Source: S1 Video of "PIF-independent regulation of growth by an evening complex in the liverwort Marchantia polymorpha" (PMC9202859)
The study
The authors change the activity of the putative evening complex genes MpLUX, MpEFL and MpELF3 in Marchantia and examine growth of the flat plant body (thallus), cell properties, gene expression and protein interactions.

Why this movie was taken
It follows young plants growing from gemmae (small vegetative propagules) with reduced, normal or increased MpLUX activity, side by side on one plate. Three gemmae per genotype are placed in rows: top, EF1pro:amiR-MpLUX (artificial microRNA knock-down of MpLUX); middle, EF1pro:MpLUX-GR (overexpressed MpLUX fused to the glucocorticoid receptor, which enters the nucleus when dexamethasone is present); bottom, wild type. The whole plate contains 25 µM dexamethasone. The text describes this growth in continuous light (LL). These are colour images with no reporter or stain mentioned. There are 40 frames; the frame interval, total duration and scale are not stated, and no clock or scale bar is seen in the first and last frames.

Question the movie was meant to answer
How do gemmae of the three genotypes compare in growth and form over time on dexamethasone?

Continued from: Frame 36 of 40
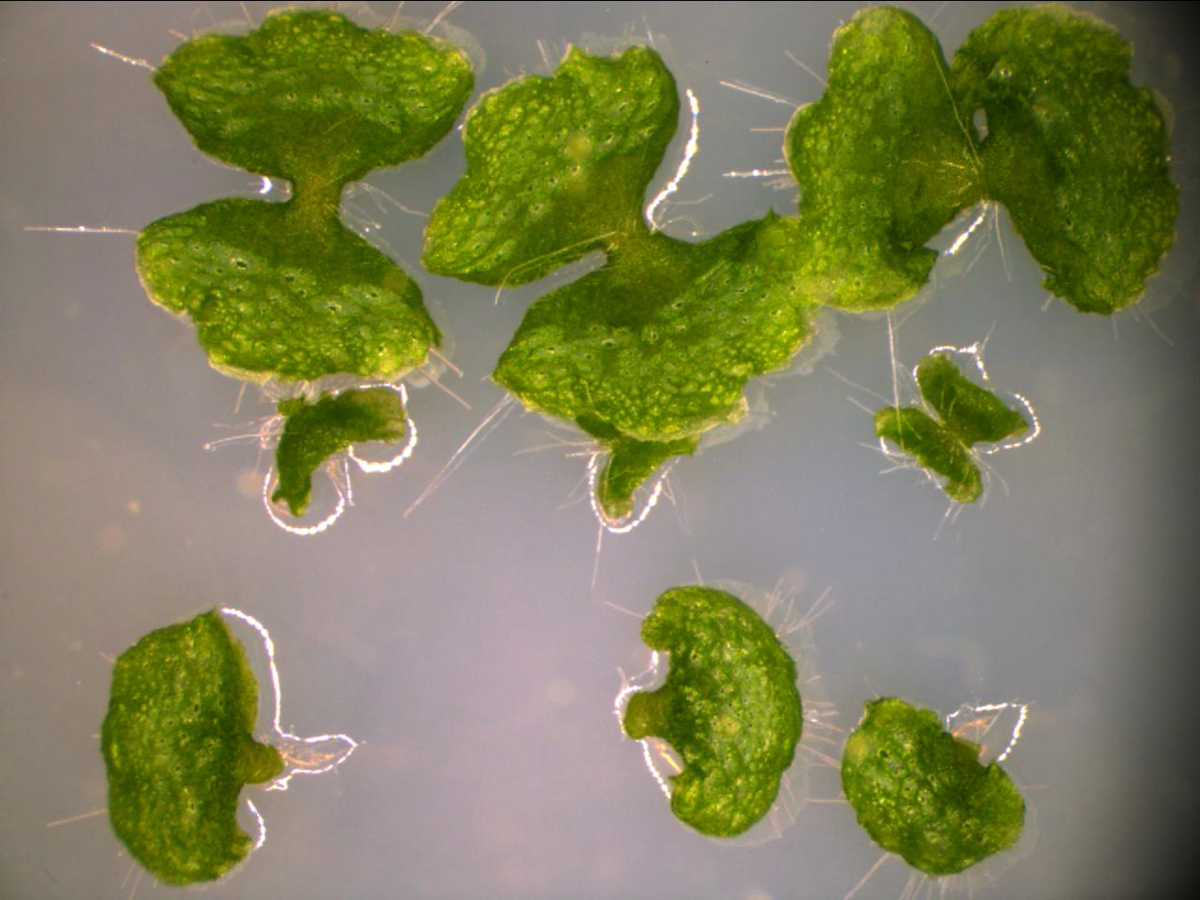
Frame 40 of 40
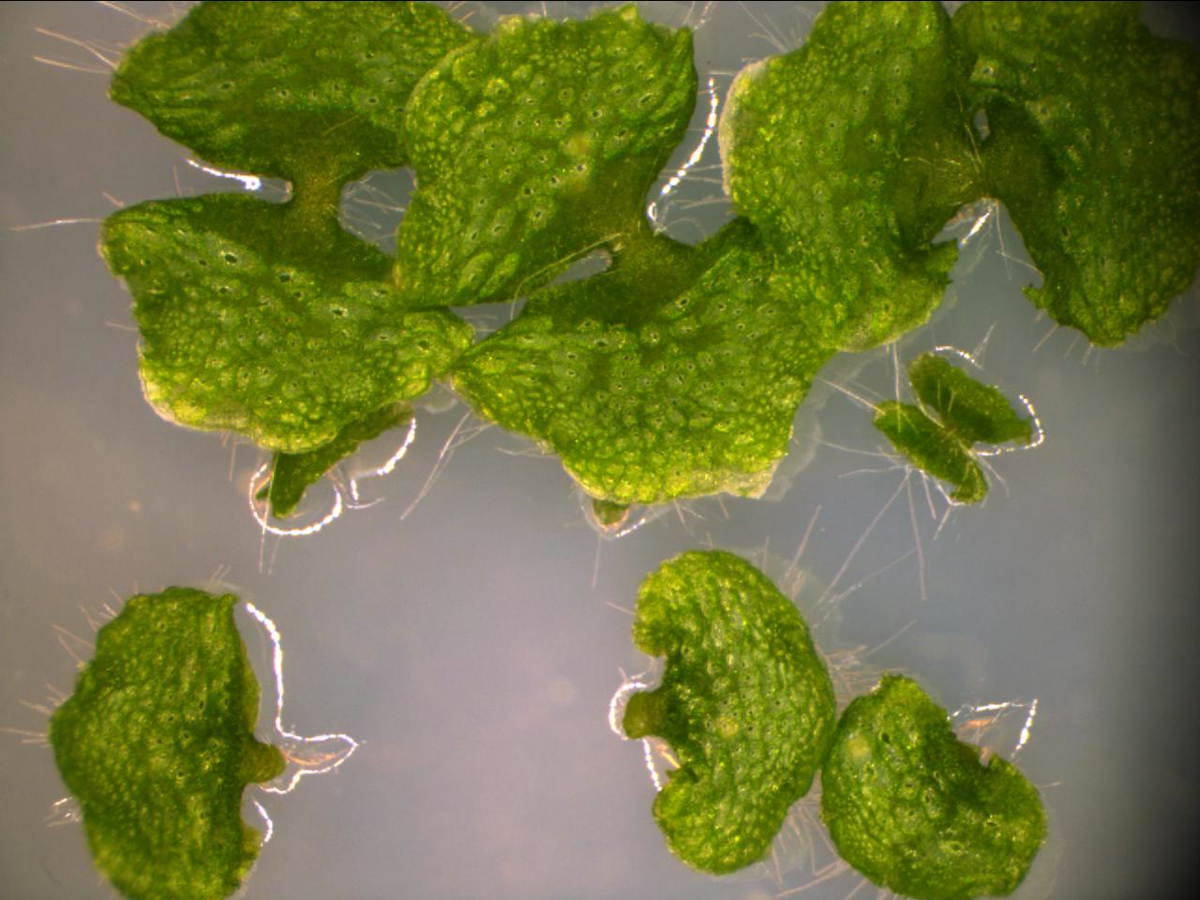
The knock-down and wild-type thalli are still in fast notch-driven growth. Measurable spans increase by about 20 to 30% in both, while the left knock-down's waist stays unchanged. Inside the knock-down lobes the probable air pores become more numerous and distinct, with small crowded bumps along the margins, as expected if young tissue is added near the apices and matures inward. The pits also multiply in the middle and right wild-type plants, which now touch.

The right MpLUX-GR plant, uncovered and with free agar around it, lengthens by only about 5% but gains about 17% in area, because its former notches keep filling. It is therefore slow, not arrested: about 4% per frame, near its rate since frame 26, against roughly 10% or more in wild type. It carries fine bumps but no resolvable pores. New rhizoids emerge from its lower margin after frame 36, and one reaches about three-quarters of the body's length by frame 40, so rhizoid tip growth remains vigorous; some other hairs nearby belong to its neighbours. The other two MpLUX-GR plants are being overgrown, so their visible shrinkage is concealment.

Neighbours now meet, and several plants exceed the field. Overall, high MpLUX strongly limits growth; knock-down shows an early lead and two active ends, but no sustained rate advantage. Without a dexamethasone-free control, nuclear MpLUX-GR remains the inferred cause.

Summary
A *Marchantia* gemma is a dormant disc that resumes growth from apical notches. Dividing cells in each notch leave daughters that expand on its flanks, while older central tissue adds little. All nine gemmae began compact (frame 1). Rhizoids emerged from about frames 3 to 6, first in knock-downs, and lobes formed by frame 11.

By frames 16 to 21, knock-downs grew from both ends into bow-ties with nearly fixed waists. All three wild-type plants spread from one end of a static base, the right one after a late start. From about frames 21 to 26, notches widened or filled in and surface bumps, probably air chambers, lined them, consistent with branching. Probable air pores appeared from about frames 30 to 31 in both genotypes and then multiplied.

MpLUX-GR plants formed notches, lobes and rhizoids, but their thalli slowed to about 4 to 5% area gain per frame after frame 21 and then held that rate. The unobstructed right plant filled in its notches by about frame 36 and kept enlarging slowly. By frame 40, neighbours touched and knock-down lobes had largely covered the other two.

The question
The movie answers partly. The MpLUX-GR effect is clear: these plants began no smaller than wild type and matched it to about frame 6, but from frame 11 to 31 the two measurable plants grew only 3- to 4-fold in area, against 7- to 10-fold in wild type. They ended small, with fine bumps and no resolvable pores. Knock-down is less clear. These plants were the largest, having gained 5.5- to 6-fold in area by frame 11 against 3.3- to 3.8-fold in the two better-growing wild-type plants. From frame 11 to 31 they grew about 10- to 11-fold, like two of the three wild-type plants, so an early start may explain most of the difference. Three plants per genotype, wild-type gemmae about a quarter smaller at the start, crowding and no dexamethasone-free control limit inference; outlines cannot separate cell division from expansion.

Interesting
1. The right MpLUX-GR plant sent out a new rhizoid about three-quarters of its body length within frames 36 to 40, while its body lengthened about 5%. High MpLUX may restrain notch-derived growth more than tip growth. The observation is fairly sure, the explanation tentative. Test by measuring rhizoid rates, with EdU labelling of dividing notch cells and cell-size measurements, with and without dexamethasone.

2. Knock-downs and at least two MpLUX-GR plants grew from two ends, whereas all three wild-type plants seemed to use one. Two-ended growth at both low and high MpLUX argues against a simple dose effect, and gemmae normally have two working notches [PMC5226888], so damage, tilting or immaturity of the small wild-type gemmae is more likely. My confidence in a genotype effect is low. Test by counting active notches in many size-matched gemmae with a meristem reporter.

3. MpLUX-GR thalli filled in their notches late and showed no resolvable pores. High MpLUX could block air-chamber formation, or simply delay the whole sequence by supplying less new tissue. The late filling-in of the right plant and its fine bumps favour delay, but only weakly. Test by sectioning or scanning electron microscopy of plants matched by size and tissue age, then washing out dexamethasone to see whether chambers form.

